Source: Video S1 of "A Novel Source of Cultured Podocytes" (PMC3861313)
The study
The authors sort cells positive for CD24, OB-cadherin and podocalyxin from human amniotic fluid (called hAKPC-P), culture them in a differentiation medium, and compare them with a conditionally immortalized human podocyte line. Podocytes are epithelial cells of the kidney glomerulus.

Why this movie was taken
It is part of the functional tests of the cells, here with flufenamic acid (FFA, 200 µM, used as an agonist of the calcium channel TRPC6) added to the solution flowing over them. Single panel: hAKPC-P on a glass coverslip (probably differentiated; the caption does not say), confocal microscope, 40x oil objective. Grey is the DIC transmitted-light image; green is Fluo-4 (brighter when calcium rises); red is Fura Red (generally dimmer when calcium rises, with this excitation). The green/red ratio is used to indicate cytosolic calcium. The printed clock (h:min:s) runs from 0 to 7 min 10.6 s over 215 frames, about 2 s apart. The moment FFA arrives is not stated. No scale bar.

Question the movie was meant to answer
Do the calcium dye signals or the shape of the cells change during FFA administration, and if so, when and in which cells?

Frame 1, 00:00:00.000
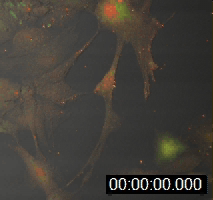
These amniotic-fluid-derived cells are being tested for a podocyte-like trait, the ability to raise cytosolic calcium when TRPC6 is activated. In kidney podocytes, TRPC6 is a non-selective cation channel in the plasma membrane. Calcium entering through it acts on the actin cytoskeleton that holds the foot processes in shape, while pumps and stores normally keep resting calcium near 100 nM. FFA should open the channel, but it also affects other channels and mitochondria, so a rise alone would not prove TRPC6 entry.

Most cells look to be at low resting calcium: the spindle-shaped cell in the centre and the one at the lower left show Fura Red around the cell body with little Fluo-4. The flat cells are dim in both dyes, probably because they are thin or took up less. They are well spread, and the large upper cell extends tapering processes with ragged ends, suggesting firm adhesion before any response.

Two places differ. The compact, blurred cell at the lower right is already strong in Fluo-4, from high calcium, heavy dye loading or a rounded, perhaps stressed cell. The upper cell has adjacent Fura Red-rich and Fluo-4-rich areas, possibly uneven dye distribution or an overlying cell. Each cell therefore needs comparison with its own baseline, assuming FFA has not yet arrived.

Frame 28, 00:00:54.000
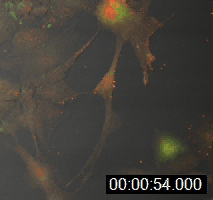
The upper cell is pulling in its free process while calcium in the field stays near baseline. The tapering tip and its ragged side branch draw back toward the cell body from the first seconds onward at a nearly even pace, and by now roughly a quarter of the process is gone. Its neighbours hold their shape, so this is local to one cell. Probably actomyosin tension is overcoming adhesions that are letting go at the tip; specks beside the side branch stay put as it withdraws, which fits still-attached material.

No sustained Fluo-4 rise with Fura Red loss accompanies this: the central and lower-left cells remain Fura Red-dominated, and the lower-right cell only flickers. Retraction without a visible calcium rise could be ordinary motility before FFA arrives, or an early effect with calcium changes too local to detect in so thin a process. The ragged ends I took as firm adhesion were therefore not stably anchored.

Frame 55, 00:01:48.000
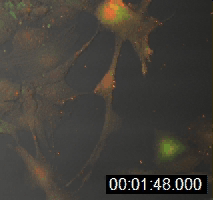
The upper cell keeps reeling in its free process, and its calcium is only now beginning to leave baseline. The tip has lost about another quarter of the remaining length, a little more slowly than in the first minute, while the side branch travels about two thirds as far. Shortening is therefore spread along the process, including the part nearer the body, which suggests that much of it has let go of the glass and is being drawn in by actomyosin tension or elastic recoil. The cell is also withdrawing on its opposite side, where its sheet and body start to pull clear of the edge of the view, so this looks like contraction of a whole cell more than of one process.

In the last few seconds before 1:48 Fluo-4 starts to gain on Fura Red in its spread margin and process, too slightly to call a response yet. In the cell body the Fura Red-rich and Fluo-4-rich areas keep their places but have begun to differ less. Free calcium would normally even out across one cytoplasm within seconds to tens of seconds, so uneven dye or an overlying cell still fits such lasting areas, with some redistribution as the body moves.

The central and lower-left cells hold their shape and Fura Red-dominated signal; the lower-right cell's Fluo-4 shifts go back and forth without a trend.

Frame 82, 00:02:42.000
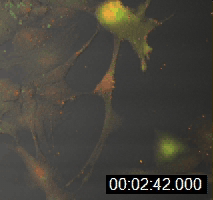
The upper cell is now raising its cytosolic calcium. Its Fluo-4 signal begins to gain on Fura Red at about 1:40 to 1:45 and climbs steadily to 2:42, through the cell body, the spread margin and the shrinking process, where the dye ratio has nearly doubled in the margin. A ramp over about a minute, without a sharp spike, suggests calcium supply slightly outpacing the pumps, as FFA-opened TRPC6 could produce; release from stores or mitochondria remains possible. The Fura Red-rich area gains Fluo-4 without visibly losing much Fura Red, so the size of the rise is uncertain.

The central cell's long process and its side flap rise in step, by roughly a third, with Fluo-4 increasing while Fura Red holds steady. Its cell body barely changes. A shared start in two separate cells fits a stimulus arriving in the solution, probably FFA. The flat cells shift by less than a tenth and the lower-left cell hardly at all, too little to call a response, and the lower-right cell drifts slightly toward Fura Red.

The upper cell's process retracts more slowly than before, while the cell's opposite side continues to draw in. Because withdrawal began about 100 seconds before the rise, a cell-wide calcium increase did not start it.

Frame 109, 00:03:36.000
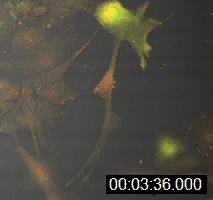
The upper cell is nearing the top of its calcium rise, almost two minutes after onset. Fluo-4 gains on Fura Red only slowly now in the spread margin, while the cell body, most clearly its formerly Fura Red-rich area, is still climbing. Calcium entry or release is therefore probably approaching balance with the pumps, as sustained TRPC6 opening could allow, though impaired mitochondrial calcium handling under FFA would also fit. Fura Red shows no clear fall. The whole picture, transmitted light included, has become about a tenth brighter since 2:42, so part of the gain in both dyes is not cellular and the ratio is the safer guide.

The central cell's long process stays raised alongside it, while its body and the lower-left body stay Fura Red-dominated, and the lower-right cell shows no rise. Flowing solution should reach such close neighbours almost together, so the difference in size of response probably lies in the cells or their dye loading.

The upper cell's process has almost stopped shortening: its tip withdraws only slightly while calcium climbs. Its opposite side still pulls in, bringing the body and a short second process more fully into view. Higher calcium is thus not restarting fast retraction of the first process, whose stump may have spent its tension or be held by remaining adhesions.

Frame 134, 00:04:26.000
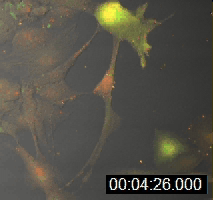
The upper cell is holding raised calcium on a plateau. Its spread margin has stopped gaining Fluo-4 relative to Fura Red since about 4:00, and its cell body gains only a little more, so extrusion and uptake into stores have probably caught up with entry or release. The brightest part of the body is now at the detector's limit, which could hide a further rise there. The central cell's long process holds its smaller rise over the same period. No recovery toward baseline is clear, which fits a stimulus that is still present, such as FFA keeping TRPC6 open, but also fits weakened calcium clearance.

The stump of the process is now almost stationary, so sustained calcium is not causing renewed retraction or general collapse; remaining adhesions are probably bearing the tension. On its opposite side the short second process is still drawing in slowly.

The lower-right cell looks brighter in both dyes, but so do the other cells and the transmitted light, by about the same fraction. That is a change in illumination or detection, and its dye balance gives no sign of a calcium rise. The central and lower-left cell bodies remain Fura Red-dominated and keep their shape.

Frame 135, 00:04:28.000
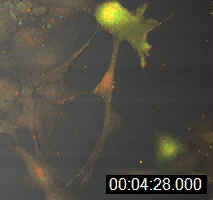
No cell visibly changes its calcium state or shape over these two seconds. The upper cell keeps its raised Fluo-4 signal through the cell body and spread margin, and its stump and ragged side branches stay where they were, consistent with the slow plateau described before: entry or release roughly matched by extrusion and uptake, with the remaining adhesions holding.

The lower-right cell's core shifts from more Fluo-4-dominated toward a more even mix of the two dyes, but its outline stays the same and the change is no larger than its earlier flicker. Blocky video compression probably contributes, so this is not evidence that its calcium fell. The central and lower-left cell bodies remain Fura Red-dominated, so nothing suggests that the upper cell's response has spread to them.

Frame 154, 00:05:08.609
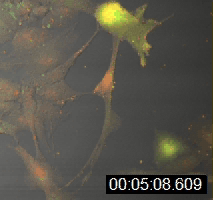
The upper cell is just beginning to lose its raised calcium, a little over three minutes after the rise began. Fluo-4 is still strong in the cell body, but in the spread margin and stump it has started to give ground to Fura Red since about 4:55, and roughly a fifth of the margin's gain is already gone. The central cell's long process turns down at the same time. Export and uptake are therefore starting to exceed entry or release. The decline is less clear in the body, where the brightest area is clipped by the detector.

A plateau this long fits continued entry, for example through TRPC6 held open by FFA, but does not exclude stores: in a human podocyte line the FFA response persisted with very little external calcium and was blocked by emptying the stores [PMC2937225]. The joint turn in two cells suggests that something they share has changed, perhaps FFA washing out, although channel inactivation on a similar schedule is also possible.

The process stump barely moves and the thin fibre on the far side stays in place, so the cell remains anchored. The lower-right cell keeps its outline and its dye balance wavers. The central and lower-left cell bodies remain Fura Red-dominated without a clear calcium response.

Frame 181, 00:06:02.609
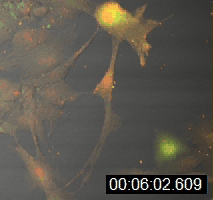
The upper cell is now lowering its cytosolic calcium quickly. The decline that started just before 5:00 steepens from about 5:15, and Fluo-4 loses ground to Fura Red across the cell body, spread margin and stump; by 6:02 the margin has lost about three quarters of its gain. Export and uptake into stores are therefore outpacing entry or release, so the earlier suggestion of lastingly weakened clearance now looks less likely. TRPC6 may be inactivating, or FFA may be washing out; without the flow timing these cannot be separated.

The central cell's long process and its thin side flap shift the same way at the same time, which supports a second, weaker calcium response there. Fura Red does not fall with Fluo-4 in that process, so this is not simple dimming or loss of focus. The lower-right cell stays Fluo-4-dominated, which argues against a field-wide loss of Fluo-4 signal, although differences in bleaching or dye leakage are not excluded.

The upper cell's stump and branches stay put, so falling calcium brings neither re-extension nor renewed fast withdrawal over this minute.

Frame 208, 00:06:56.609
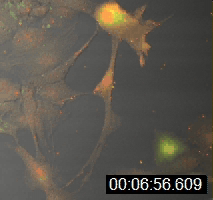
The upper cell is still clearing cytosolic calcium, about two minutes into its recovery and more slowly than before. Fluo-4 keeps losing ground to Fura Red in the spread margin, which is now close to its starting dye balance, and in the cell body, where the Fura Red-rich and Fluo-4-rich areas seen at the start re-emerge with less contrast. Pumps, exchangers and stores therefore probably still remove calcium faster than it enters. The gradual decline would suit fading TRPC6 entry or store release, through inactivation or FFA washout, better than an abrupt channel closure.

The central cell's long process has almost returned to its own starting balance, and the side flap is close to it. The flat cells and the cell at the far edge also shift faintly toward Fura Red, too little to separate a weak response from imaging effects. A steady bleach or leak of Fluo-4 is not the main cause, because the responding areas level off near their starting balance. The lower-right cell stays Fluo-4-dominated with only brief flicker, so it gives no sign of recovery, though its blurred signal makes it a poor control.

The stump and branches hold their positions, so the earlier retraction is not reversed as calcium falls.

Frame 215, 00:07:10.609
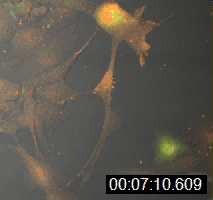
The upper cell ends the movie nearly recovered, still clearing calcium slowly over these last 14 seconds. Fluo-4 gives up a little more ground to Fura Red in the spread margin, which is back to within a few percent of its starting balance, and in the cell body, which remains somewhat above it. Export and uptake therefore still slightly exceed residual entry or release. The stump and ragged branches stay put. The lower-right cell's core only flickers, and the central and lower-left cell bodies remain Fura Red-dominated.

Across the recording, the upper cell gives a strong slow calcium rise, plateau and fall, and the central cell's long process follows the same course more weakly, while others respond faintly or not at all. That course is compatible with FFA-opened TRPC6, but without the time of FFA arrival, a TRPC6 blocker or calcium-free solution, it does not identify the channel. The only marked shape change, contraction of the upper cell with retraction of its process, began before the rise, and the process slowed during it, so the calcium increase is unlikely to have triggered it.

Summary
In podocytes, TRPC6 lets calcium into the cytosol, where pumps and stores oppose the rise and actomyosin and adhesions can respond to it. Here the upper cell gives a strong response and the central cell's long process a weaker one on the same schedule. The upper cell begins withdrawing its free process within seconds of the start, while its Fluo-4/Fura Red balance is steady; it loses about half its length, mostly by 2:42, and the stump then barely moves. Its opposite side, with a short second process, also draws in and continues slowly, so the whole cell contracts. Its dye ratio rises from about 1:40 to 1:45, roughly doubles in the spread margin, and plateaus there by about 4:00. From about 4:55 export and uptake gain the upper hand, and by 7:10 the margin is close to its starting balance and the cell body somewhat above it. The slow course fits TRPC6 entry but does not identify the channel.

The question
The movie answers this partly. Calcium dye signals do change, strongly in the upper cell: compare 0:00 with 2:42 and 4:26 (rise and plateau), then 6:02 and 7:10 (recovery). The central cell's long process rises by about half and returns, starting and turning within seconds of the upper cell; its flap follows with a smaller rise. The flat cells and lower-left cell shift by less than a tenth and the lower-right cell shows no rise, so no response can be claimed there. Shape changes mainly in the upper cell, which starts contracting about 100 seconds before its calcium rises. Neighbours keep their shape. The shared timing suggests a common stimulus, but whether FFA caused either change cannot be decided, because its arrival is not stated and no vehicle control is shown. Fura Red never falls clearly, so the size of the rise is uncertain. Both dyes and the transmitted light brighten by about a third in every cell, so brightness alone should not be read as calcium or thickness.

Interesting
First, contraction precedes the calcium rise by about 100 seconds. The order is clear, but the link is a guess: membrane tension might open mechanosensitive channels, or both might reflect stress in one cell. TRPC6 itself is a doubtful tension sensor, since the purified channel did not respond to stretch [PMC6918743]. Imaging more cells before and after a timed FFA addition, with a myosin inhibitor or calcium-free solution, would test this.

Second, the central cell's process responds while its body hardly does. A thin process has more membrane per volume, so entry would raise calcium faster there, or dye held in organelles or nucleus may mask the body's change. I am fairly sure of the process response, because Fluo-4 rises and falls there with steady Fura Red, far more than in flat cells of similar brightness; I am less sure of its cause. Ratio traces by region, with vehicle controls and TRPC6 knockdown, would help.

Third, the source of the calcium is open. In a human podocyte line FFA raised calcium even with very little calcium outside, and emptying the stores inhibited the response, in a way that depended on nephrin [PMC2937225]. If these amniotic cells behave like podocytes, the long plateau here could come partly from stores. Repeating the movie in low calcium and after store depletion would test this.

